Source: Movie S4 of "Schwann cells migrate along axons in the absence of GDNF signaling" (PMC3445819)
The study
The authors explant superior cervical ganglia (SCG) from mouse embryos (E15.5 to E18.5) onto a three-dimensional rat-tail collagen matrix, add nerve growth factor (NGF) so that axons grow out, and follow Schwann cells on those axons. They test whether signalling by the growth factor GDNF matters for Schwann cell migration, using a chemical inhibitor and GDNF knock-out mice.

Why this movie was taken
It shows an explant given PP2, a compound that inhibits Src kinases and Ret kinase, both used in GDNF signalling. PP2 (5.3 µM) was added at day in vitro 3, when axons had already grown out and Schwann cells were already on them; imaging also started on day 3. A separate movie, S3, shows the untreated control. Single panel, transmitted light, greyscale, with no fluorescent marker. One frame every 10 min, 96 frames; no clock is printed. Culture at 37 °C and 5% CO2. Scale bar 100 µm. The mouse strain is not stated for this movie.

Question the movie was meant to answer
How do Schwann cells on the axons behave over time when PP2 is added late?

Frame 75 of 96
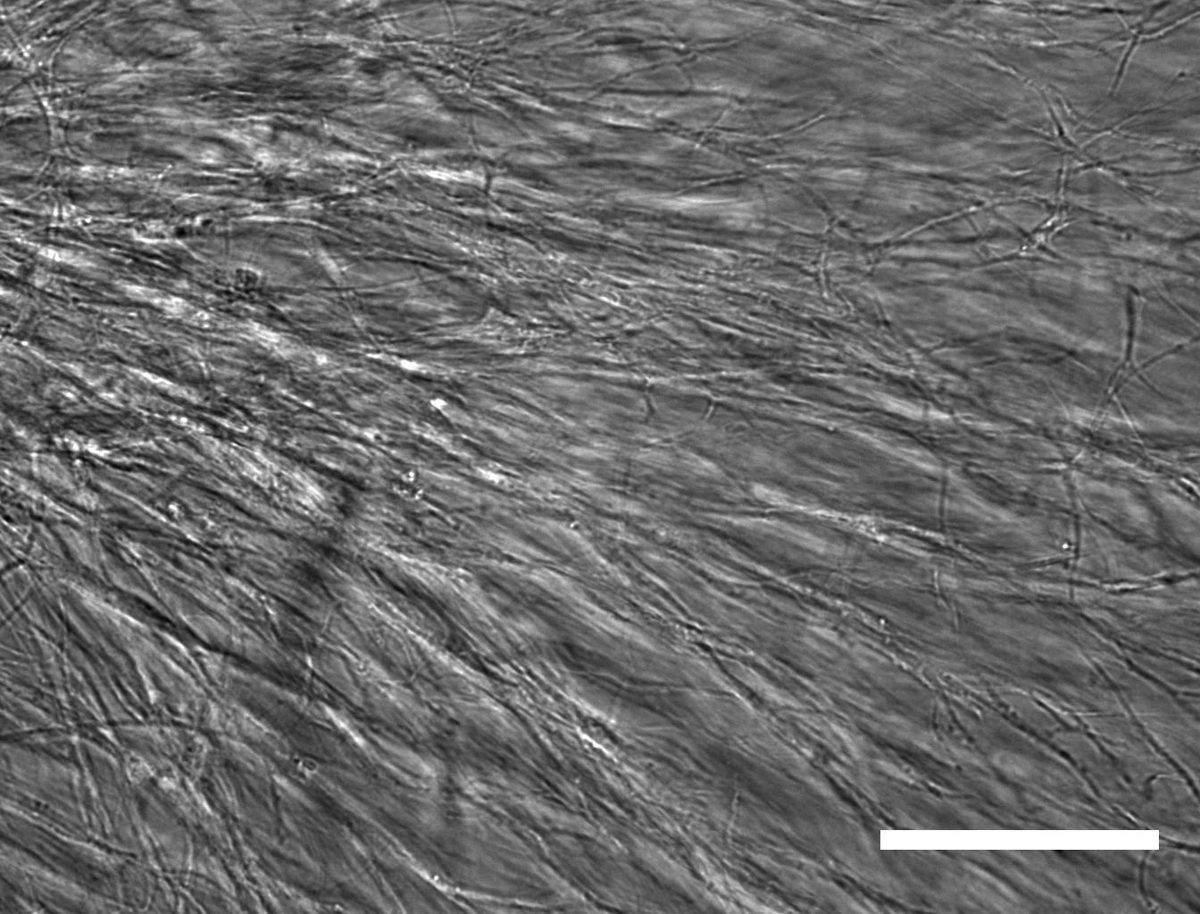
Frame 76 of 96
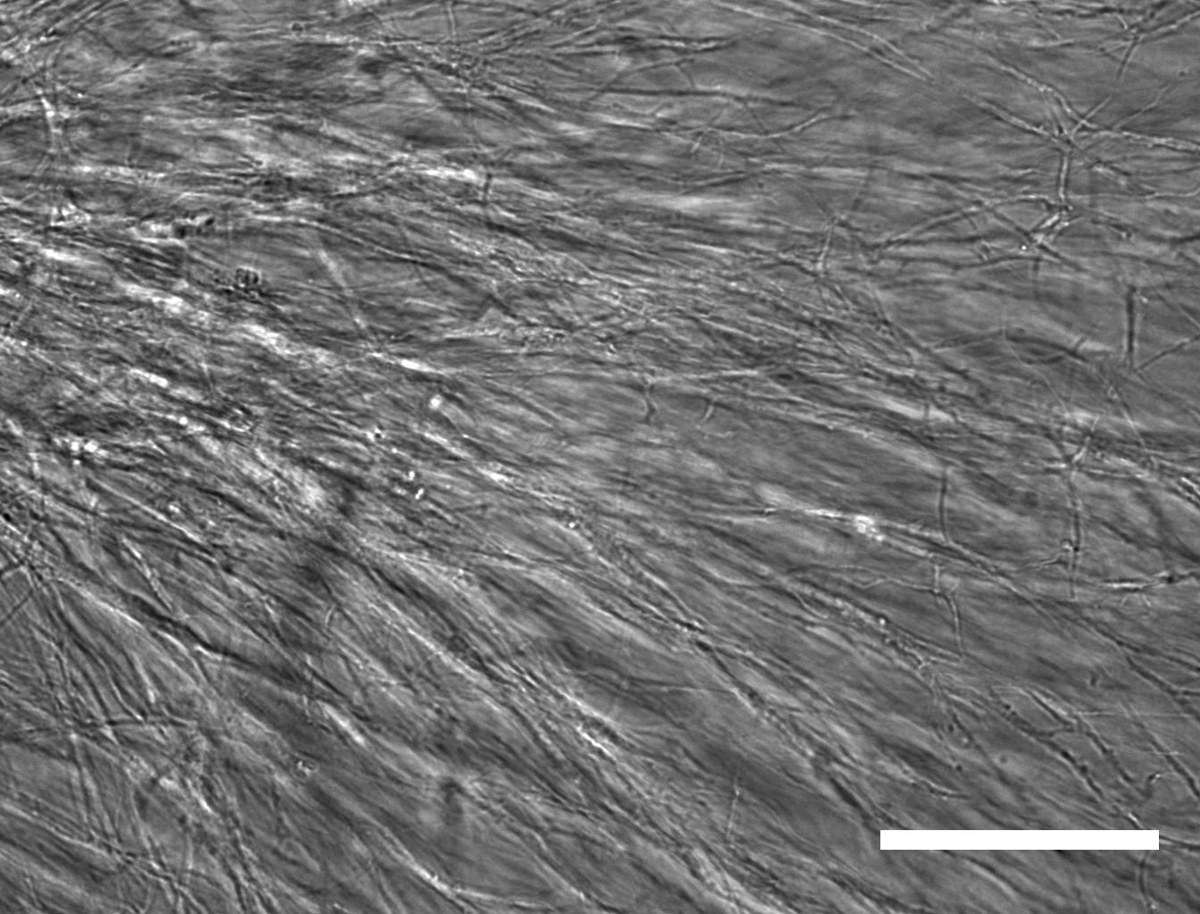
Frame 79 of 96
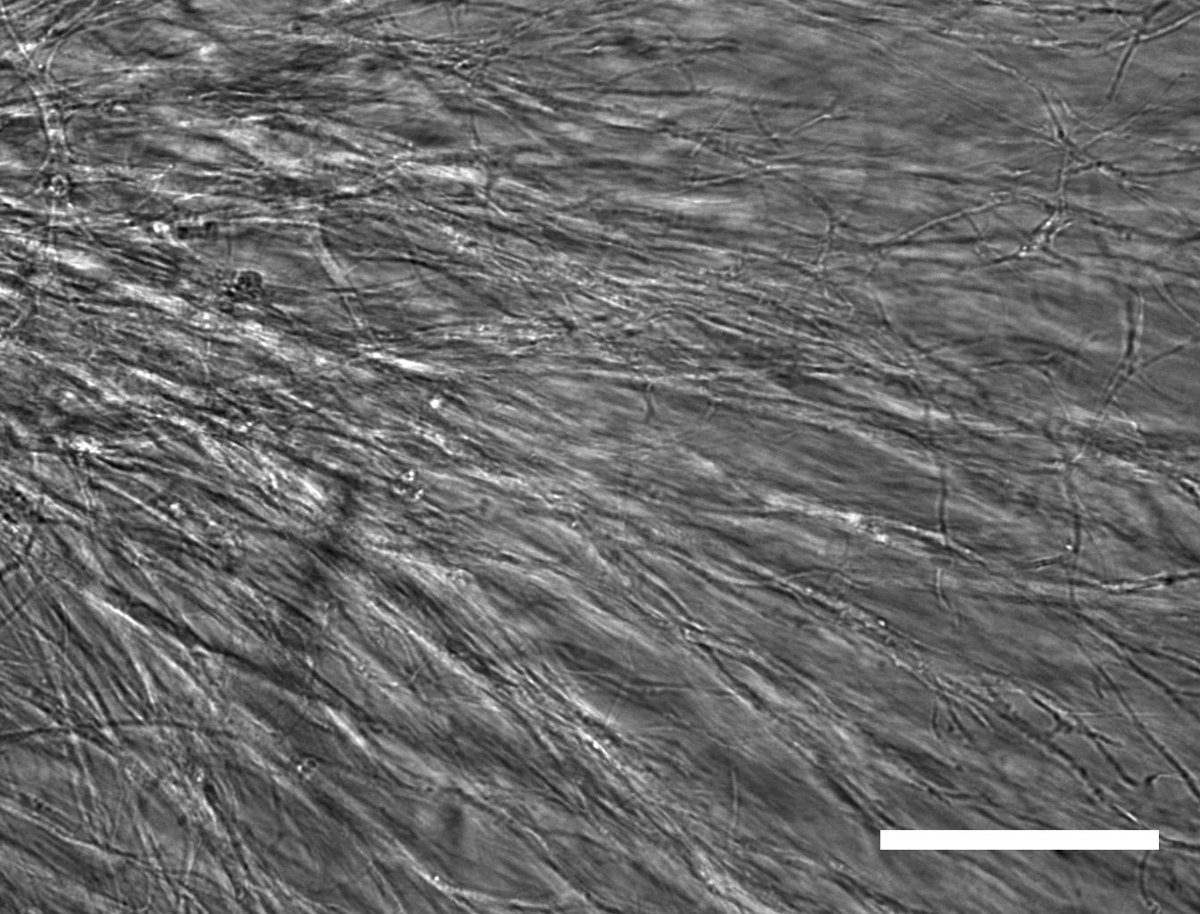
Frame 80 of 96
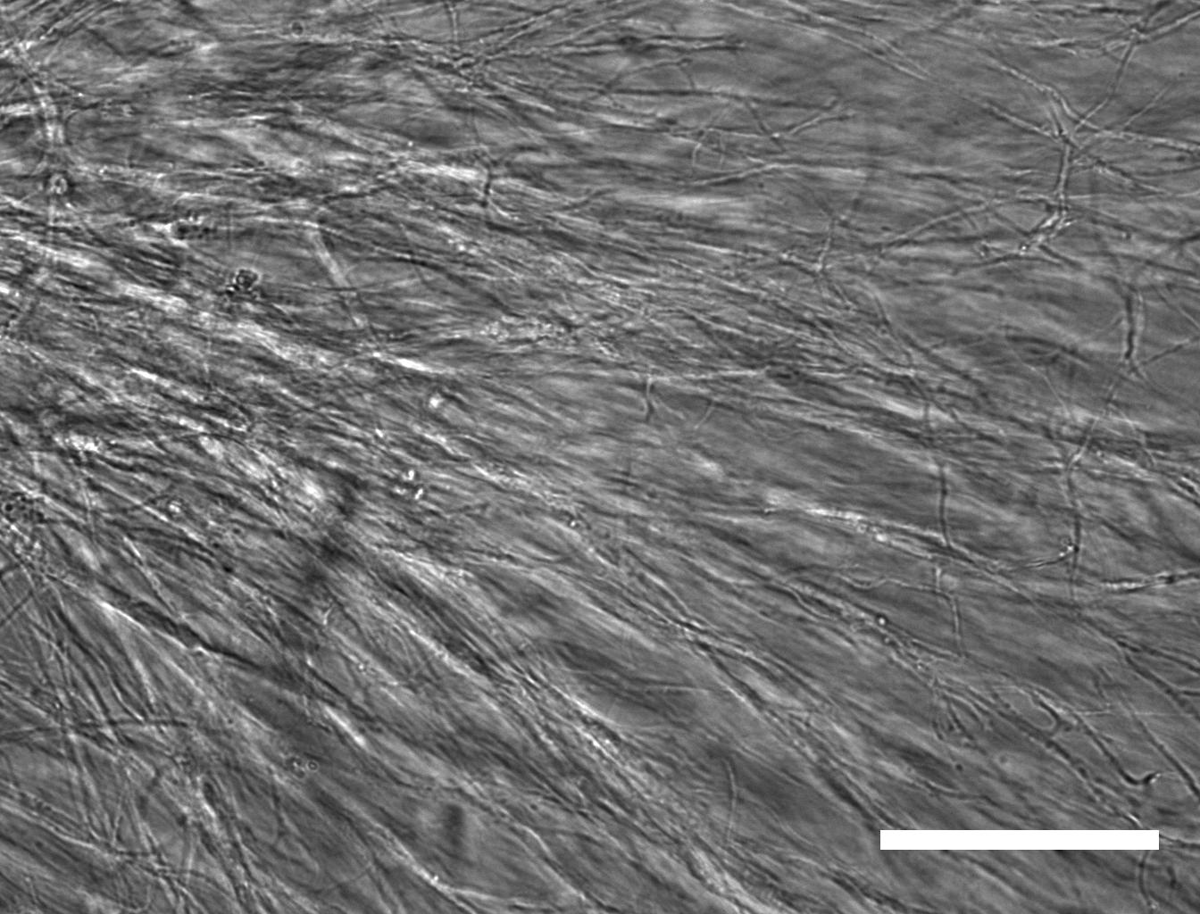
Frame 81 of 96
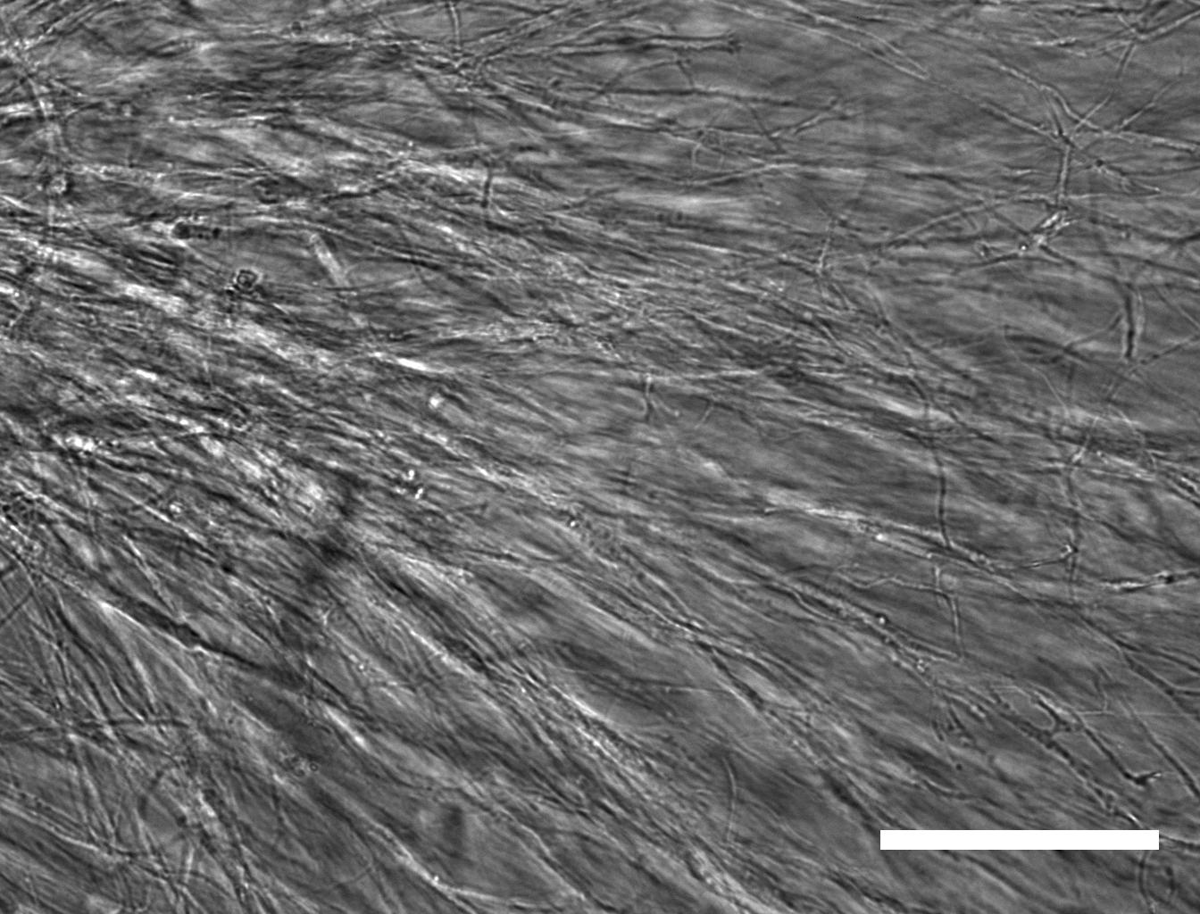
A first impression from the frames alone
Probable cell body forms on a transverse strand and moves along it, across the outgrowth direction. Seen in frames: a thin oblique strand is visible at this site through much of the movie, and a branched, triangular node lies near its upper end in frames 1-20. From about frame 74 a rod-like thickening roughly 15-20 µm long builds up on it and is clearest at 79-85. Its bright, body-like part then lies progressively farther down the strand (82, 90, 93, 96), by very roughly 15-20 µm. The notes treated it only as an angular profile that sharpened. Inference: a Schwann cell or other non-neuronal cell is using a cross-link as a track. If so, guidance follows whichever fibre is contacted, and not only the radial direction, even under PP2. Staggered refocusing along a tilted fibre could mimic part of the shift.

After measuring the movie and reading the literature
A cell slides along a crosswise nerve strand
In a drug-treated nerve culture, one spindle-shaped cell, probably a Schwann cell, slides about 33 µm in three hours along a strand that cuts across the local axons, and one cell in the untreated culture does the same.

Two things cannot be tested here: what the cell is, and whether PP2 was acting on it. There is no marker, z-stack or drug readout. What follows concerns one cell under PP2 and one in the control.

Schwann cells colonise nerves by crawling along axons. Most axons in this explant fan out radially, so following an axon and heading outward look alike. A strand that cuts across the fan separates the two. The strand here lies at about 60° to horizontal and its neighbours at 13°, so it crosses at about 47°: oblique rather than transverse.

A bright segment sits on the strand for most of the movie. Around frames 79-83 a granular spindle with a rounded rear becomes sharp near the upper end. Its rear edge, read by eye, advances from 14 to 47 µm by frame 96: about 33 µm in 170 minutes, or 11 µm/h. Peak texture moves in order at both ends of the path, frames 80-82 and 92-96, but is weak or out of order in the middle. The strand's dark edges spread around the body, and a fibre crossing its path stays still.

Several measurements did not help. Patch tracking and texture cross-correlation found no reliable velocity, brightness centroid did not shift, and position correlates with slow focus change (r -0.57). Focus steps do not match movement steps (r 0.15), focus stays in its earlier range, and drift is below one pixel. Refocusing keeps about 10%. Whether the cell turned in from a radial fibre or rose into focus is open.

The control gives a clearer case. In S3 a spindle on a horizontal strand, in fibres about 54° to it, waits for hours, rounds its rear, and slides roughly 50 µm at frames 84-96. So off-axis travel does not require PP2. Frequencies were not compared, and the other four movies are too coarse.

The source paper, the nearest known work, states that Schwann cells migrate in PP2 as in control. Its figure for this experiment plots only distance to the leading cells, and its scheme draws only radial paths. Alignment of Schwann cells to axons is already established.

The observation stands, with a larger displacement and a later onset than first described. That these two cells follow the strand they sit on is the best reading. That guidance generally follows whichever fibre is touched, even under PP2, is untested. Scoring cell direction against local fibre angle in labelled z-stacks would test it.

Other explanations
1. Staggered refocusing along a tilted fibre, about 10%. For: position drifts with slow focus change (r -0.57), automated trackers found no clear velocity, the mid-path texture signal is weak, and the body changes from bright to dark-edged. Against: steps do not follow focus jumps (r 0.15), the body has its own granules and rounded rear, fixed fibres on the path do not shift, and a sharper S3 case exists.
2. The same cell was on the strand all movie and only its organelle-rich part moved in frames 79-96, about 25% as a variant of the main reading. For: a bright segment at about 23-35 µm and a granular node at the upper end at frames 3-28. Against: texture at 14-17 µm rises only at 80-81 and then falls.
3. A fibroblast or macrophage rather than a Schwann cell, about 15-20%. For: no marker. Against: a bipolar spindle moulded to the strand, like axon-associated cells in S3.
4. Passive pull by strand tension or bundling, under 5%. Against: the crossing fibre and strand ends stay put.
5. A PP2 effect on direction, under 5% on present evidence. Against: one control cell does the same. Rates were not compared.

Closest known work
Nearest: PMC3445819 (source, opened). Schwann cells migrate along axons with late PP2, as in control. Left as new: only that one such path is oblique to the local axons.
PMC3241675 (same group, opened in part): same assay, S100-positive migrating cells, movies S6, S8 and S10 with arrows for migration direction. Differs: ErbB inhibitor and aphidicolin; passages read do not describe transverse links. Its movies were not seen and could show the same thing.
PMC13108569 (opened, passages): in adult DRG explants most control Schwann cells lie within 30° of axon trajectories, dependent on Plexin-B1. Same: orientation follows the axon. Differs: adult regeneration setting, orientation rather than travel, no Src or Ret block.
PMC5662575 (abstract only): contact guidance persists under myosin II inhibition and follows local fibre orientation. Same principle; other inhibitor.
No paper on Schwann cells crossing between bundles came up in 6 searches, a small open-access sample.

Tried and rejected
Brightness centroid: dominated by a static bright segment, no net shift. Baseline-regressed residual: contaminated by changes in neighbouring fibres, with a misplaced axis. Patch tracking: locked on static fibres, about 2 µm net. Texture cross-correlation: sign and size depend on lag, controls equally scattered. S3 texture kymograph: only a short diagonal. An earlier slow descent of the granular node at frames 3-36 in S4 cannot be separated from focus changes. A second S3 strand carries moving cells but is only modestly off the local axons and was not counted.

